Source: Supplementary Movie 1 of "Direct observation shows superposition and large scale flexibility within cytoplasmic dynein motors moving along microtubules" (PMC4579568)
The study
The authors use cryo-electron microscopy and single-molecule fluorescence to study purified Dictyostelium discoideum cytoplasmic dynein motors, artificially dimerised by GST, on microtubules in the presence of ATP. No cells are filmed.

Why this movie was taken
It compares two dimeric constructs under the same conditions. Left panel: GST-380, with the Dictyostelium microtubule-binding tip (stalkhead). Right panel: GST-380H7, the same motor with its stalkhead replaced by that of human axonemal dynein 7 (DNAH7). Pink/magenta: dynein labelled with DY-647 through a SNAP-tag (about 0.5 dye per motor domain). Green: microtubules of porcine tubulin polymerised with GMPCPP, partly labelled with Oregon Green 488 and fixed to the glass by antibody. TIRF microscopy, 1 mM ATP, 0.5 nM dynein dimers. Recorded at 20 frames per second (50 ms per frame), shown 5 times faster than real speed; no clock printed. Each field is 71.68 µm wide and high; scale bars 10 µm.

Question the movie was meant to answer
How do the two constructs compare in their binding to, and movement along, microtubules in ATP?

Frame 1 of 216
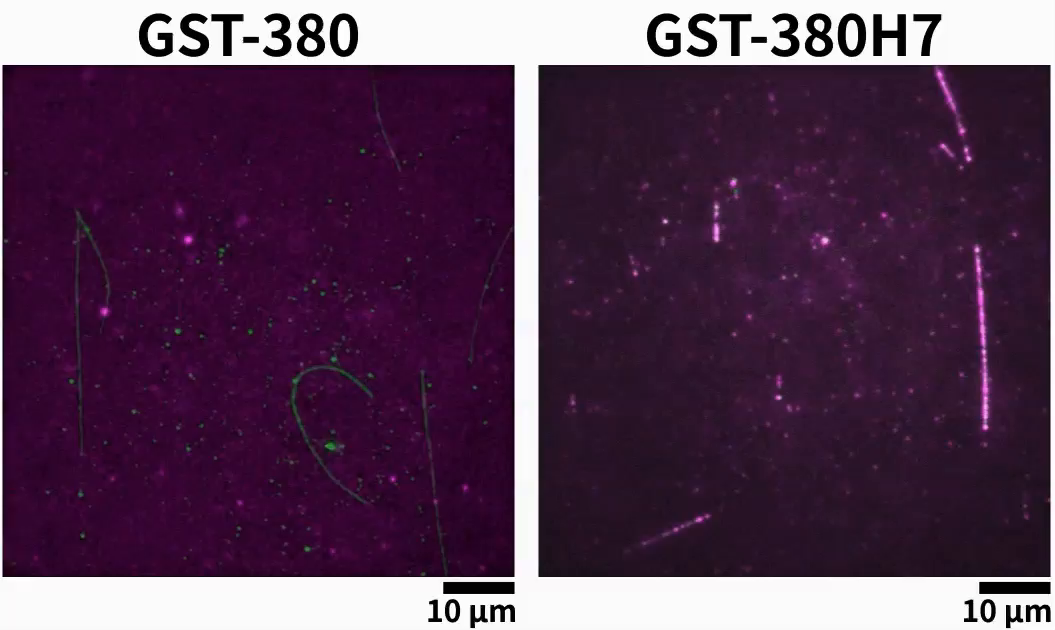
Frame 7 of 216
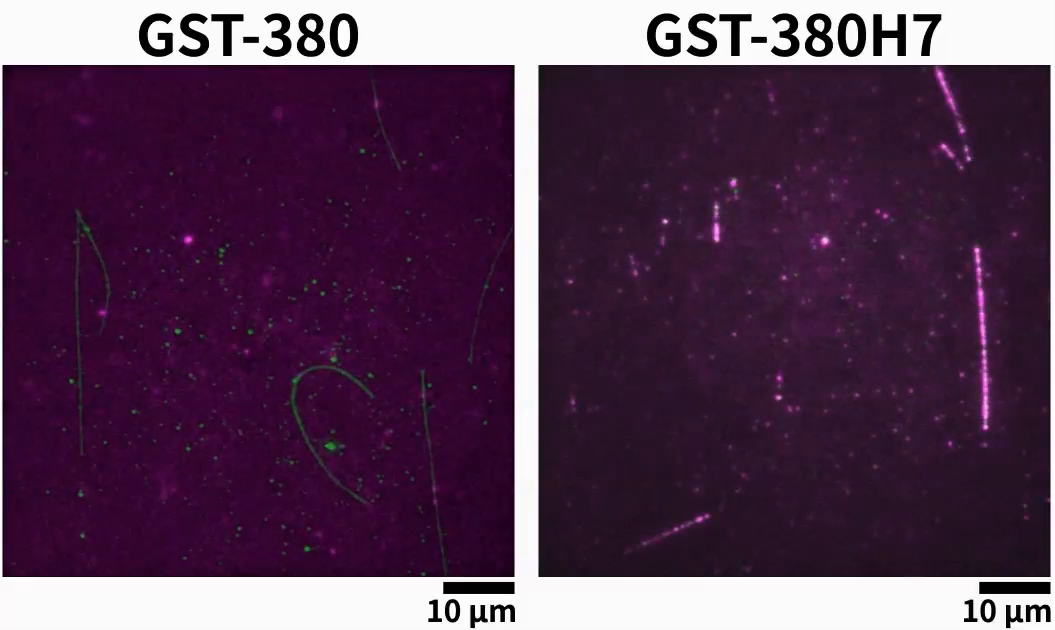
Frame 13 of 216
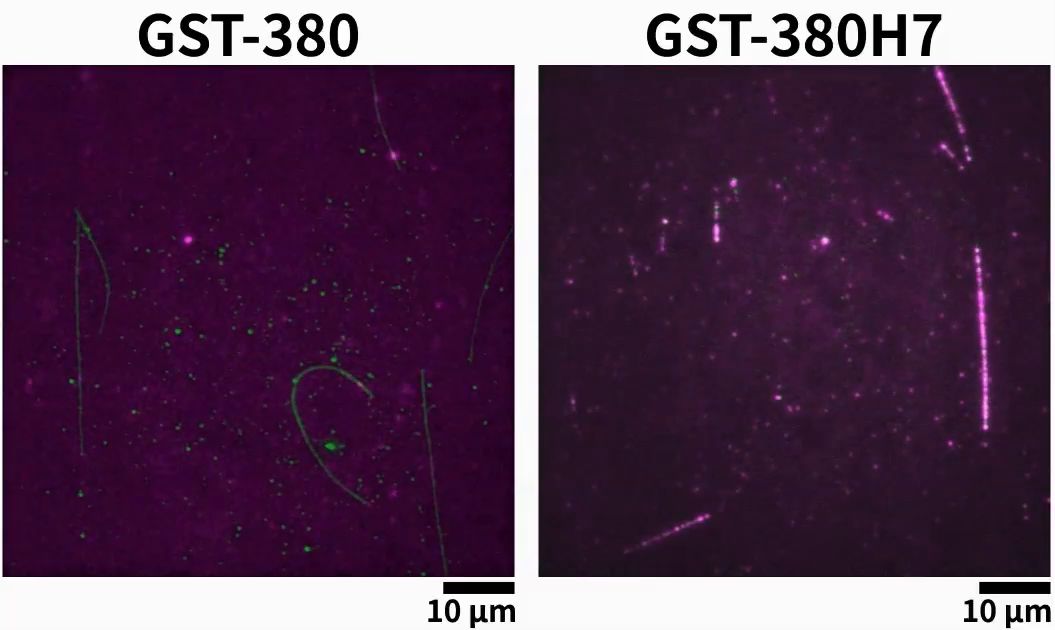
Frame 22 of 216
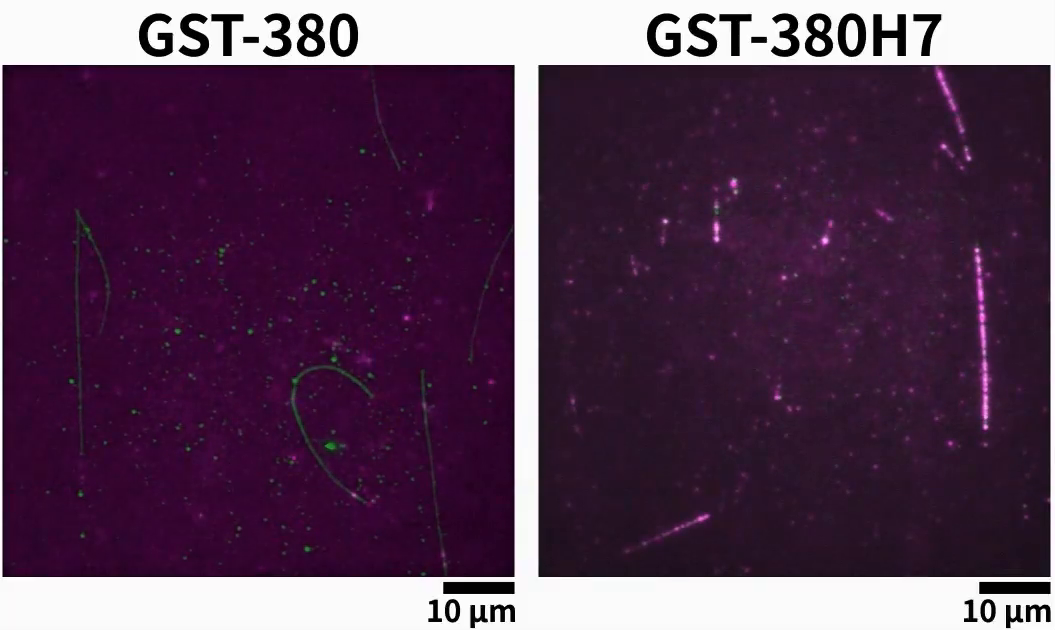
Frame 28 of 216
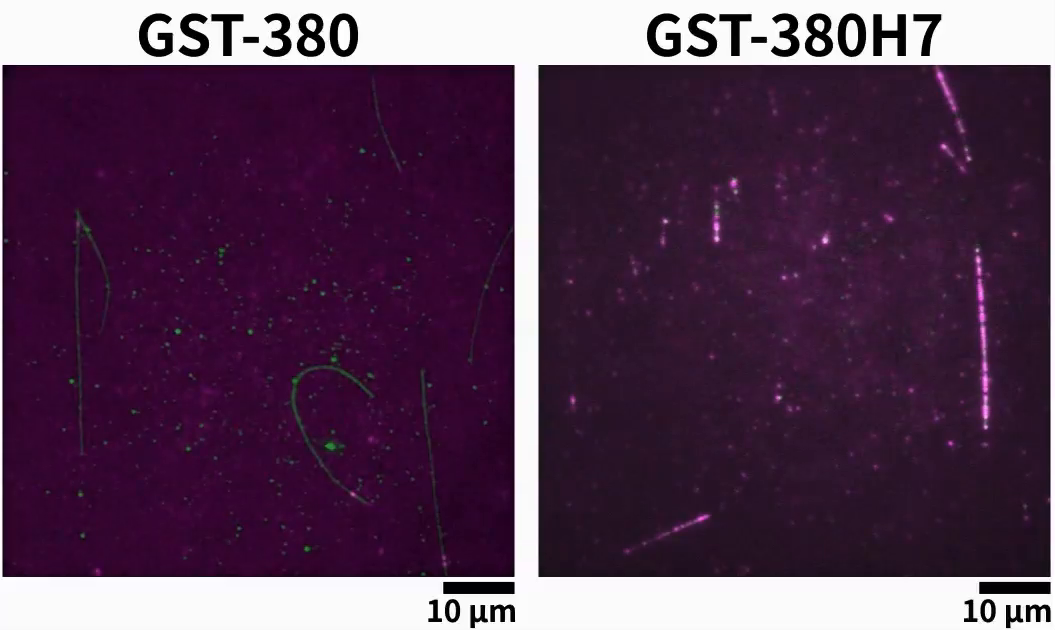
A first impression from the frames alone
Dynein repeatedly lands on, and probably walks along, a short track with no visible tubulin. Seen: dynein here is not randomly scattered. It appears early (about frames 1-28), sits at one place for a long time (about 41-99), and returns near 105-120, 130-136, 153-154 and 209-216. The positions fall on one short diagonal line about 2-3 µm long, and the signal is sometimes drawn out along it (frames 13, 22, 105). In at least two episodes (about 7-44 and 105-120) it shifts toward the lower-right end of this line, and in the first it then stays there for tens of frames. No continuous tubulin line is visible. Inference: this may be a weakly labelled or unlabelled microtubule that GST-380H7 walks along, with dynein parking at its end. The notes treated off-filament signals as dynein touching glass. If the reading holds, some 'glass' events are real runs, and this sparse track offers cleaner single-motor data than the crowded coats, including dwell at a track end.

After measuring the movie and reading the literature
Dynein walks along a nearly invisible short microtubule
A patch that looks like empty glass is most likely a short, barely labelled microtubule: dynein molecules land on it and, in three of three clear runs, move the same way along a 2.7 µm line, with one faint speck of labelled tubulin where they stop.

The filament cannot be seen directly and its polarity is not marked, so the identity of this track is inferred. What is seen is that dynein in this patch keeps to one line. The 218 localisations span 2.7 µm, with 47 nm scatter across the line and 797 nm along it, from the start to the end of the movie. Drift is too small to matter.

Straightness alone proves little: two static spots also make a line, and 388 of 2,915 well-populated windows pass a simple shape test. Requiring many positions with no gap leaves about four places in the panel, this one having the smallest gap. The thresholds were chosen after seeing the data.

The stronger evidence is movement. Three of three clear runs go to the lower right. Small opposite shifts at frames 128-131 and 201-213 are probably a new arrival and fading, but they count against strict one-way motion. The codec's keyframes alone reproduce the first run; the other two fall between keyframes. In the GST-380 panel only 3 of 622 tracks moved this far.

The first reader missed a small static green speck at the lower-right end, visible before dynein arrives and after it leaves. The rest of the line is no greener than random places. A short, barely labelled microtubule fits best. The Methods give 40 pM labelled to 4 µM unlabelled tubulin, perhaps a misprint, and other tracks here are nearly dark.

Speeds cannot be fixed. At an assumed 24 frames per second they are about 156, 217 and 568 nm/s against a published mean of 190: weak support.

The stay at the end should not be read as microtubule-end retention. Ten of 43 isolated specks of similar brightness also show dynein signal for 40 frames or more, though some of these may lie on tracks themselves. Intensity falls in levels, so more than one molecule is probably involved.

The paper plots one-directional runs of this motor but, in what I read, not this site or end dwell in fluorescence. Mapping microtubules by motor runs is established, and dynein complexes pausing at minus ends are known. In Movie 2, 1 of 34 off-filament tracks moved 0.5 µm, against 28 of 73 on filaments. The finding is sound but ordinary: some apparent glass binding in this panel is probably on poorly labelled microtubules.

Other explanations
1. Random dynein sticking to glass (2%): two or more static spots can mimic a line, but not 31 gap-free positions with three same-way runs.
2. Codec ghosting (2%): jumps every 24 frames show keyframes and some fading ghosts are probably codec. Keyframes alone carry the first move and the stay; runs B and C have no such independent check.
3. Drift or bleed-through (1%): drift at most about 0.2 px; mid-track pixels have the dynein colour ratio with no green offset.
4. A linear aggregate rather than a microtubule (5%): explains collinear sticking, less easily three same-way runs. Not excluded without a second tubulin marker.
5. For the end dwell only, sticking at a speck rather than end retention (about 60%): 10 of 43 similar specks hold signal as long, and positions agree within about 30 nm along and 93 nm across the line. Caveat: some of those specks are themselves on weak tracks (780, 664), so the count does not fully separate the two. Bleaching rather than departure may end the signal.

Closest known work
Nearest: PMC4579568 (source, opened): same motor, one-directional runs on visible microtubules. Left as new: only that one such run site has almost no visible tubulin.
PMC5746200 (motor-PAINT, opened): purified kinesin runs map microtubules and their polarity. Same principle; kinesin, fixed cells.
PMC3985186 (opened): RNA-dynein-dynactin complexes often pause or detach on reaching the minus end in vitro. Similar end behaviour; different complex, polarity-marked microtubules.
PMC6978368 (opened): same chimera tracked by gold, 117 ± 19 nm/s at 1 mM ATP on GTP-polymerised microtubules. Does not, in passages read, treat hidden tracks or ends.

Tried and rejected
Faint green filament after removing dynein leak: none above random segments. Line shape as sole proof: rejected, 388 of 2,915 windows also pass; a stricter gap-free test was used (its thresholds were set after seeing the data). End dwell as end retention: weakened by the speck count. Automated linking joined different molecules on crowded tracks ('track' 1-105), so run speeds come from kymograph peaks. Movie 2 tested by tracking as well as by eye. Searches found no report of this particular case.

